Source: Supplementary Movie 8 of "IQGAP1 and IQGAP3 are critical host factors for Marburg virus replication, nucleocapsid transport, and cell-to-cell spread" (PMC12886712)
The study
The authors knock out the scaffold proteins IQGAP1, IQGAP2 and IQGAP3, singly or together, in human hepatoma Huh-7 cells by CRISPR/Cas9, infect the cells with Marburg virus, and test several steps of the viral life cycle.

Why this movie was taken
It is one of five (Movies 6-10) comparing control and knockout clones. The clone is not labelled; by file order it is probably the IQGAP3 single knockout, but this is unsure. Live cells were infected with recombinant virus expressing VP30-GFP (green), which labels viral nucleocapsids: lower-intensity particles about 1 µm long. VP30-GFP also accumulates in viral inclusion bodies, which are highly fluorescent and perinuclear. Single green channel, one panel, 63x oil objective, 48 h after infection; one image every 500 ms for 100 s (200 frames). No clock or scale bar is printed.

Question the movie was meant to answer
How do nucleocapsids move inside the cell in this clone, how fast and how far, and does this differ from control cells?

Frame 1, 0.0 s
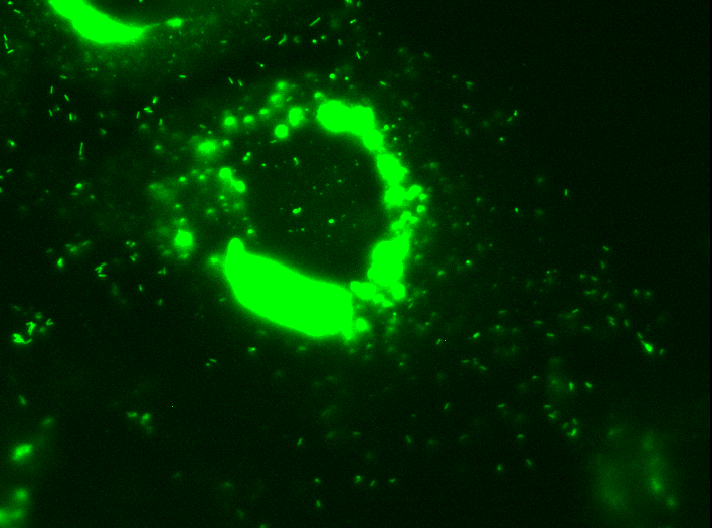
At 48 h this hepatoma cell is deep into Marburg virus production, with both its viral factories and their product present. In filovirus infection generally, inclusion bodies are where the RNA genome is copied and wrapped by NP, VP35, VP30, VP24 and L into rod-shaped nucleocapsids. Released rods travel to the plasma membrane, where VP40 and glycoprotein envelop them for budding. Earlier work showed that this travel stops when actin polymerization is blocked (PMC6923871); for the related Ebola virus it also depends on Arp2/3 (PMC7407605). IQGAP1 has been seen on Marburg nucleocapsids and in a trail behind moving ones (PMC4199773), so the movie asks whether rods in this clone, probably lacking IQGAP3, still move as fast and as far as in control cells.

Here VP30-GFP fills one massive inclusion and a chain of smaller ones around a dark, rounded area that is almost certainly the unlabelled nucleus. The specks over it probably lie in thin cytoplasm above or below. Dimmer short rods are scattered far into the periphery, so assembly and release have evidently occurred. Some rods cluster, and their orientations are mixed. A neighbour at the upper left has its own large inclusion, so cell borders, and which cell some rods belong to, are uncertain. A single frame cannot show which rods are moving; the longest streaks could be rods end to end or rods that moved during the exposure.

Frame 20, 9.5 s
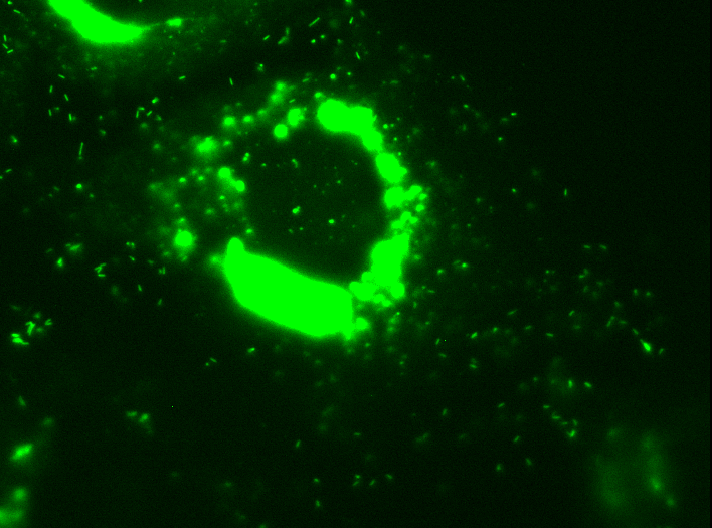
The nucleocapsids behave as a mixed population: a minority runs steadily while most are held in place. One rod leaves the side of the inclusions at the ring's lower right and heads outward, another in the far right periphery heads inward, and a third, left of the ring, moves away from it. Each covers about three to four rod lengths in 9.5 s on a nearly straight path. Taking a rod as 1 µm, that is 0.3-0.4 µm/s, within the 0.1-0.5 µm/s reported for filovirus nucleocapsids (PMC6923871). Steady headings fit pushing by growing actin, which is not labelled here. Neighbouring rods, the left-hand clusters and the specks over the nucleus nearly hold, so drift cannot explain the runs; held rods may be tethered, crowded or at the membrane.

A third behaviour appears in the dark band between the neighbouring cell and the ring. A few rods there shift by up to about a rod length between half-second images, tumble, and change direction at random. That is probably free diffusion in a fluid space, such as a vacuole or a gap between cells.

The large inclusions barely change. Some of the longest streaks persist, arguing against motion blur and favouring rods joined end to end, or overlong nucleocapsids.

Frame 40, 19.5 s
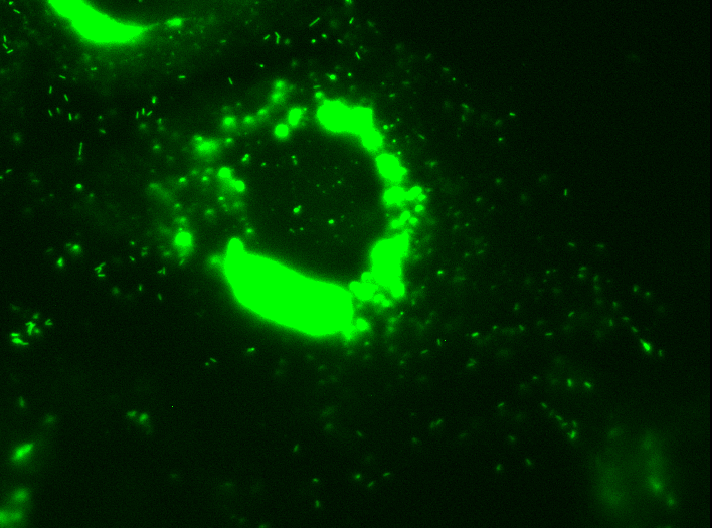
The running nucleocapsids keep their momentum, and they run in all parts of the cell rather than in one active region. The rod left of the ring continues almost straight away from it for another three rod lengths, at about 0.3 µm/s. The one that left the ring's lower right side keeps going outward at about 0.4 µm/s, while the rod from the right periphery continues inward but slows. From about 12.5 s a rod also travels along the ring's upper edge, covering three rod lengths in 7 s. Beyond the lower right flank another passes close to a held rod and bends its course. With inward, outward and circumferential runs together, there is no common outward stream, as expected if each rod is pushed by its own local actin assembly, though actin is not labelled here.

Most rods, including the compact left-hand clusters and the long streak near the neighbouring cell, hold their places. Holding for nearly 20 s is hard to explain as a brief pause and favours tethering, crowding, or particles already at the membrane. The tumbling rods between the two cells continue to wander without net progress.

The small inclusions show no clear fusion and the large ones keep their outlines; their saturated signal would hide internal exchange.

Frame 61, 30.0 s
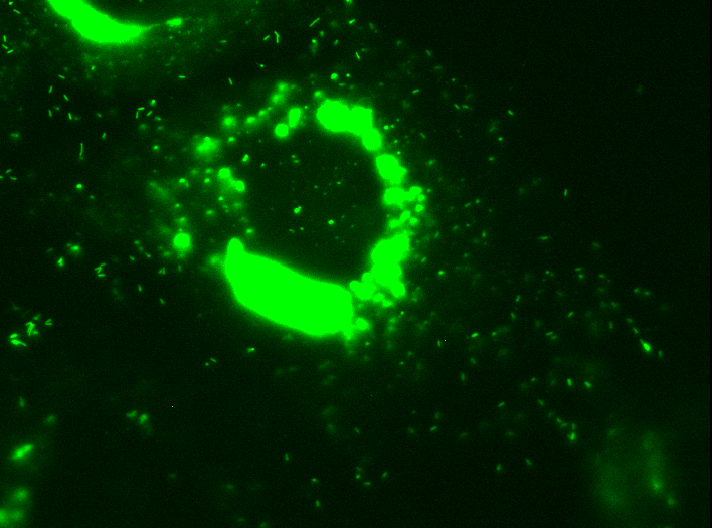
One running nucleocapsid now reaches a stopping place. The rod that has moved steadily away from the left side of the ring comes alongside a bright, held rod near the edge of view, after about nine rod lengths in 30 s, or roughly 0.3 µm/s. This shows how moving and held particles can come to lie together. Elsewhere, the rod on the ring's upper edge continues along it, the rod from the right periphery goes another four rod lengths inward, and a rod near the ring's upper right shoulder keeps travelling around it rather than lingering. Mobile and held rods lie side by side, so mobility probably depends on whether each one engages growing actin or is anchored.

Beyond the cell's right margin, in the dark area without cytoplasm, a single faint particle wanders and drifts in and out of focus from about 19 s onward. It is probably free in the medium, perhaps a released virus particle, although its identity and its origin are unknown and no budding is visible.

In the band between the neighbouring cell and the ring, the rearranging group is the freely tumbling rods; the long streak and the rods beside it stay put. The inclusions and most specks over the nucleus barely change.

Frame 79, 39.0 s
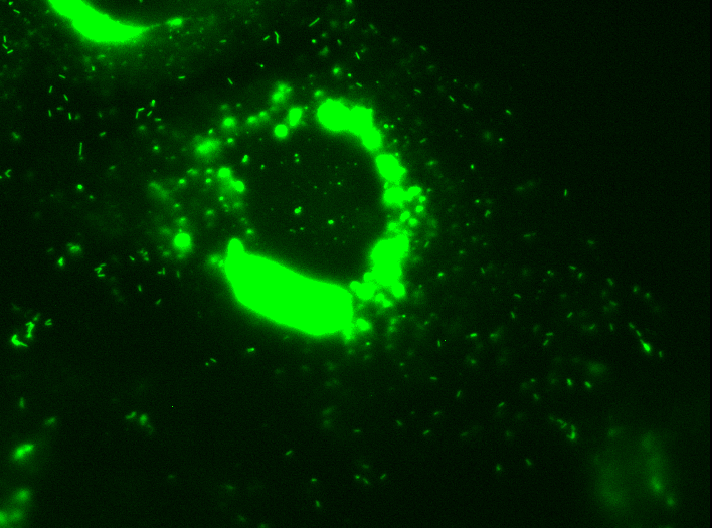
The nucleocapsids show that a run can end, turn or slow within seconds. The rod that came up to a held rod at the left edge of view stops and settles against it, so transport there gives way to holding. Beyond the lower right flank, a rod that had been travelling toward the nucleus rounds a bend and heads back outward for about three rod lengths. The inward rod from the right periphery keeps going at about 0.3 µm/s, and the one on the ring's upper edge continues around it.

Beyond the upper right shoulder, one of two neighbouring rods leaves its partner by about a rod length. Its net shift of about 1 µm in 9 s is small beside its faster neighbours, so rods in the same cell differ widely in speed and a slow rod cannot by itself be taken as an effect of the clone. Farther down that flank, a rod sharpens around 34 s and turns from lying to upright; it is probably the one that left the ring's side, seen dimly on the way.

One left-hand cluster also rearranges: a loose rod beside its upper member slides to that member's foot. The bright peripheral group mostly holds, and the inclusions keep their outlines, with no visible fusion.

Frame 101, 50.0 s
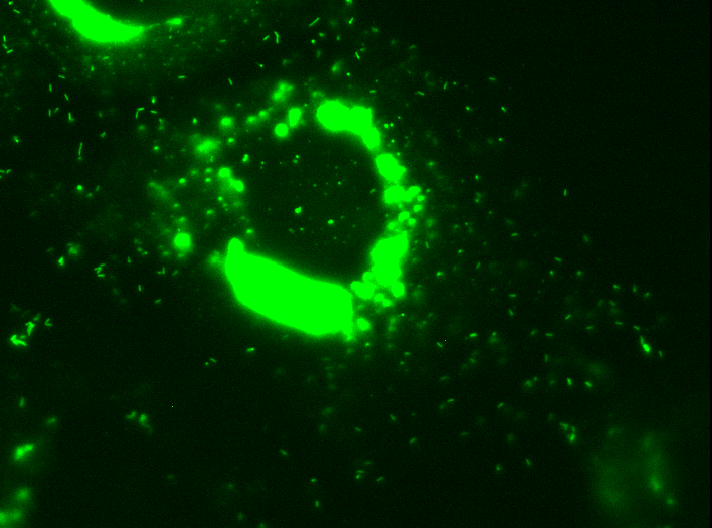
A nucleocapsid beyond the upper right shoulder of the inclusion ring shows that moving rods can change heading. Followed without a break, it shifts a little over two rod lengths, about 2 µm, in 11 s and swings from oblique to upright late in the interval, while a rod nearer the ring barely moves. The path runs more around the cell than outward, so transport here is not simply radial. Pushing by a local actin tail that bends or restarts would fit, but this remains a guess with actin unlabelled.

Other rods are faster. On the right flank one runs outward in a straight line for about four rod lengths, and left of the ring another sweeps four rod lengths along a smooth curve, both at nearly 0.4 µm/s. The inward rod from the right periphery is still advancing after 50 s and about fourteen rod lengths of net travel, so long-range transport persists in this clone.

The left-hand clusters are not simply anchored. The loose rod that had slid down the upper one crosses to the lower one at about 42 s, and the lower cluster's own members fold together. In the bright peripheral groups the main bodies hold but fainter rods beside them rearrange. The large inclusions hold, with no clear fusion.

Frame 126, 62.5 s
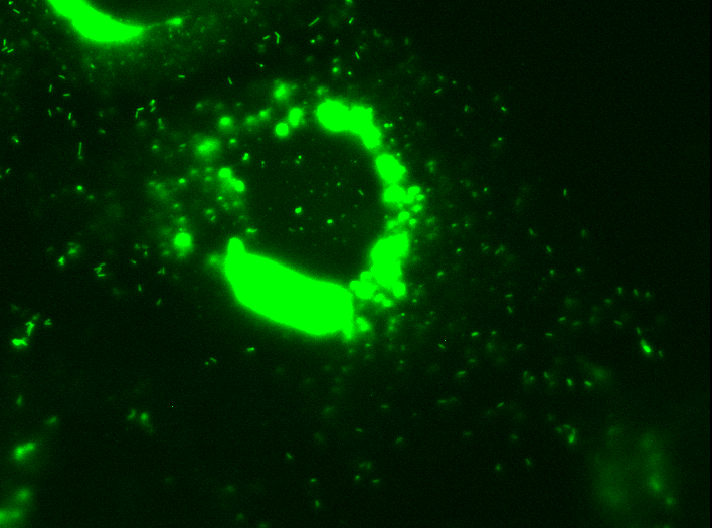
A nucleocapsid over the nucleus is now travelling. A short rod that came out from the glare at the right inner edge of the inclusion ring around 47 s moves inward by about two rod lengths during this interval and reverses its tilt near 57 s, while the specks around it hold. It can be followed through the interval, so replacement by another rod is unlikely. The thin cytoplasm above or below the nucleus, perhaps its cortical actin, therefore probably supports transport too, here at only about 0.15 µm/s. Slow movement has also been reported for Marburg nucleocapsids at the plasma membrane, about 0.1 µm/s against 0.4 µm/s in deeper cytoplasm (PMC6923871).

Beyond the upper right shoulder, the rod that had turned upright is the same one, now oblique again, dimmer and still creeping onward. The rod running outward on the right flank covers nearly four more rod lengths, to the outer part of the flank.

Between the neighbouring cell and the ring, at least two rods tumble and jump about independently, sometimes passing beside held ones. This random motion contrasts with the persistent headings of the running rods. The bright peripheral cluster bodies and large inclusions hold.

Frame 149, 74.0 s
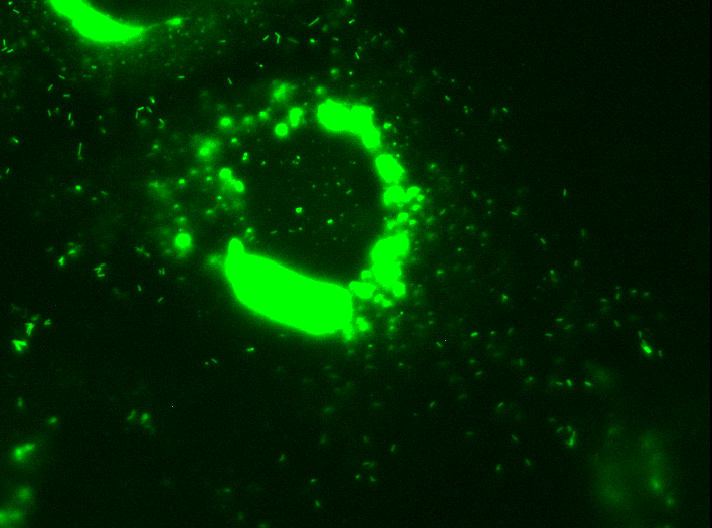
Nucleocapsids now run on both sides of the nuclear edge, which strengthens the case for transport in the thin cytoplasm there. The rod from the right inner edge of the ring keeps its inward heading, covers nearly two rod lengths, and swings to the opposite tilt by 72 s. At about 0.15 µm/s it is slow, but its lasting direction argues against random jostling, and speeds near 0.1 µm/s are reported for Marburg nucleocapsids at the plasma membrane (PMC6923871). A second rod emerges from the glare at the large inclusion's left tip at about 64-68 s and moves along the lower nuclear edge for roughly two and a half rod lengths. It may have just left the inclusion or come from beneath it.

Left of the ring, a rod emerges from among the small inclusions and runs about five rod lengths away in 11.5 s, more than 0.4 µm/s, among the fastest here. On the right flank the rod that had run outward has turned and comes back almost as far, so a heading is not fixed.

The lower left-hand cluster opens from a compact mass into an arrow-like shape from about 72 s. Between the neighbouring cell and the ring, the tumbling rods keep changing angle and spacing while the long streak stays fixed. The large inclusions hold.

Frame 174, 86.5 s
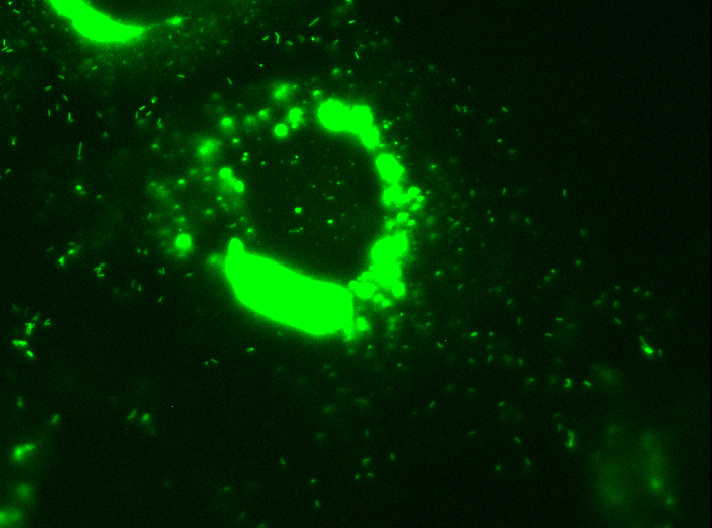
Two nucleocapsids over the nucleus travel in opposite directions, so this is not a drift of the cytoplasm as a whole. The rod from the right inner edge of the ring continues inward by about three rod lengths, at roughly 0.25 µm/s. Near the lower nuclear edge the other slides about four rod lengths, reaches a held speck around 80 s, moves past it, and closes on a second by 86 s. At about 0.3 µm/s, both fit the range for actin-driven Marburg nucleocapsids, though actin is not labelled.

Left of the ring another rod comes away from a small inclusion and runs about five rod lengths outward at nearly 0.4 µm/s. It comes out of the inclusion's glare, so a true release or a rod passing underneath would look alike.

One left-hand cluster loses a member. The arrow shape that had formed around 72 s opens after 82 s, and by 86 s a rod lies separately below. Because this cluster had already taken in a rod and folded, its members were probably only loosely held.

Between the neighbouring cell and the ring, the change from a hook to a looser line comes from freely tumbling rods passing beside a held, bent one, while the nearby long streak stays put. The large inclusions hold, with no visible fusion.

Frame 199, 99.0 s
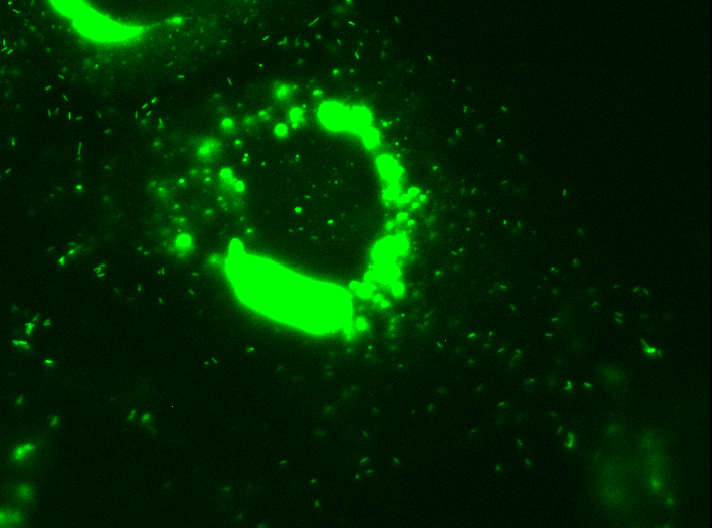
At the end of the recording, the nucleocapsids are still switching between holding and moving. The rod that separated from the lower left-hand cluster moves on by about three rod lengths in 12.5 s and ends roughly five from the rods it left, which hold their places. Its steady heading, at about 0.25 µm/s, favours engagement by actin over simple detachment and diffusion, although the cause is not visible.

Over the nucleus, the inward-moving rod continues in the same direction by more than three rod lengths, at close to 0.3 µm/s. The rod on the lower nuclear edge slips past the second held speck around 93 s and moves on beyond it, while both specks keep their places. The apparent meeting was therefore a passing, and held particles did not stop it. Since neighbouring specks stay still, slow cytoplasmic drift is an unlikely explanation for either run.

The large inclusions and the long streak barely change, and the rods in the band between the two cells still tumble at random. This clone therefore retains directed nucleocapsid movement at normal-looking speeds; whether the range is reduced needs full tracks from it and the control.

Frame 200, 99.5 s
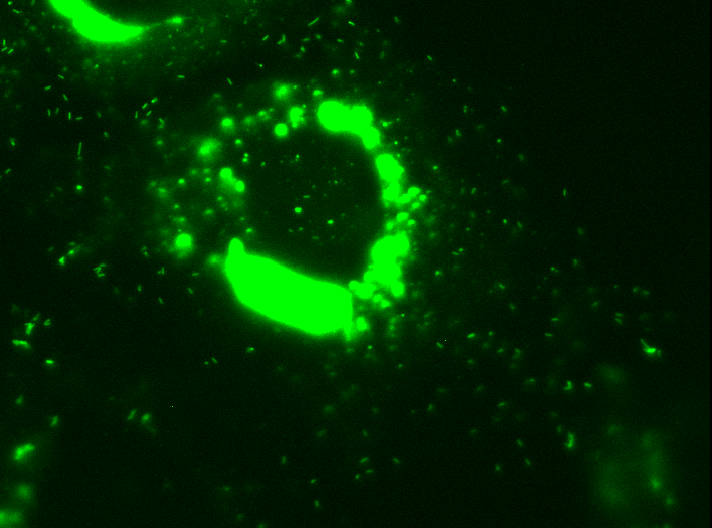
The running nucleocapsids make no clear net move in this last half second, and the inclusions, the left-hand clusters and the rods over the nucleus all keep their places. At the few hundred nanometres per second typical of directed Marburg runs, a rod covers only a fraction of its own length between these two images. The stillness therefore does not show that transport has stopped or slowed in this clone.

The rods in the dark band between the neighbouring cell and the ring do change place and angle within the same half second. That makes the contrast clear: actin-driven runs are slow per step but keep their heading, whereas these rods move far per step and get nowhere, as expected of free diffusion in a thin fluid.

Elsewhere a few rods seem to tilt without travelling, which could be thermal rocking of a loosely held particle or the start of a turn; a single step cannot separate these from a change in focus. Displacement accumulated over many steps is what separates runs from jitter, and the effect of the knockout still depends on comparing such tracks with control cells.

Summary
Marburg virus inclusion bodies assemble nucleocapsids, which must cross the cytoplasm to the plasma membrane; other work shows that this travel needs actin polymerization (PMC6923871). At 0 s, this cell already has large VP30-GFP inclusions around its nucleus and rods far into the periphery. Three behaviours then run side by side. Most particles hold. A minority runs steadily, everywhere in the cell: from 0 to 30 s one rod left of the ring covered about nine rod lengths and settled against a held rod; from 0 to 50 s one from the right periphery moved inward by about fourteen; from 12.5 to 55 s one followed the ring's upper edge. Two crossed the thin cytoplasm over the nucleus in opposite directions, from about 47 s and 64 s to the end. A third group, in the dark band between the two cells, tumbled at random throughout. One left-hand cluster took in a rod at about 42 s, folded, opened at 72 s and lost a rod after 82 s; it ended about five rod lengths away. The large inclusions kept their outlines. Some rods came out of inclusion glare, but I saw no certain release, fusion or budding.

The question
The movie answers how nucleocapsids move here, and answers the comparison only weakly. Taking a rod as 1 µm, directed runs had a median net speed of about 0.2 µm/s over 10 s, with the fastest tenth above about 0.35 µm/s. This fits the 0.1-0.5 µm/s reported for filovirus nucleocapsids (PMC6923871). Net range reached about 8-15 µm for the longest runs. Runs made up about 6% of 10 s track segments, while about 86% were nearly still, including small inclusions and specks. Inward runs were at least as common as outward ones (about a third and a quarter), with the rest mainly circumferential. Companion Movies 6 and 7, measured the same way, gave similar median speeds and mostly still particles, so nothing here points to slower movement. But those clones are unlabelled too, each is one field, and actin is not shown. If this is the IQGAP3 knockout, remaining IQGAP1 may compensate, which is a guess. Tracks from many labelled cells are needed.

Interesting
First, the rods tumbling between the two cells shift by up to a rod length in half a second yet make no net progress. They probably diffuse in a thin fluid: a vacuole, or released virus trapped between cells. A faint particle also wandered outside the cell's right margin around 19-30 s, probably free in the medium. I am sure of the random motion, unsure of the compartment. A membrane dye, or surface staining for glycoprotein, would show where they lie.

Second, holding is reversible. A running rod joined a held one and stopped, and a loosely built cluster exchanged members. Tethering, crowding or membrane docking could hold them, and actin engagement could free them. The events are clear, the cause is not. Co-imaging LifeAct and VP40, with acute Arp2/3 inhibition, would test this.

Third, the largest inclusion stayed elongated and angular, and touching inclusions did not visibly fuse. Ebola inclusions behave as liquid organelles (PMC10288931), so these may be stiffer, or confined by the nucleus and cytoskeleton. Saturation hides the interior and 100 s is short. Photobleaching recovery at lower exposure would test this.

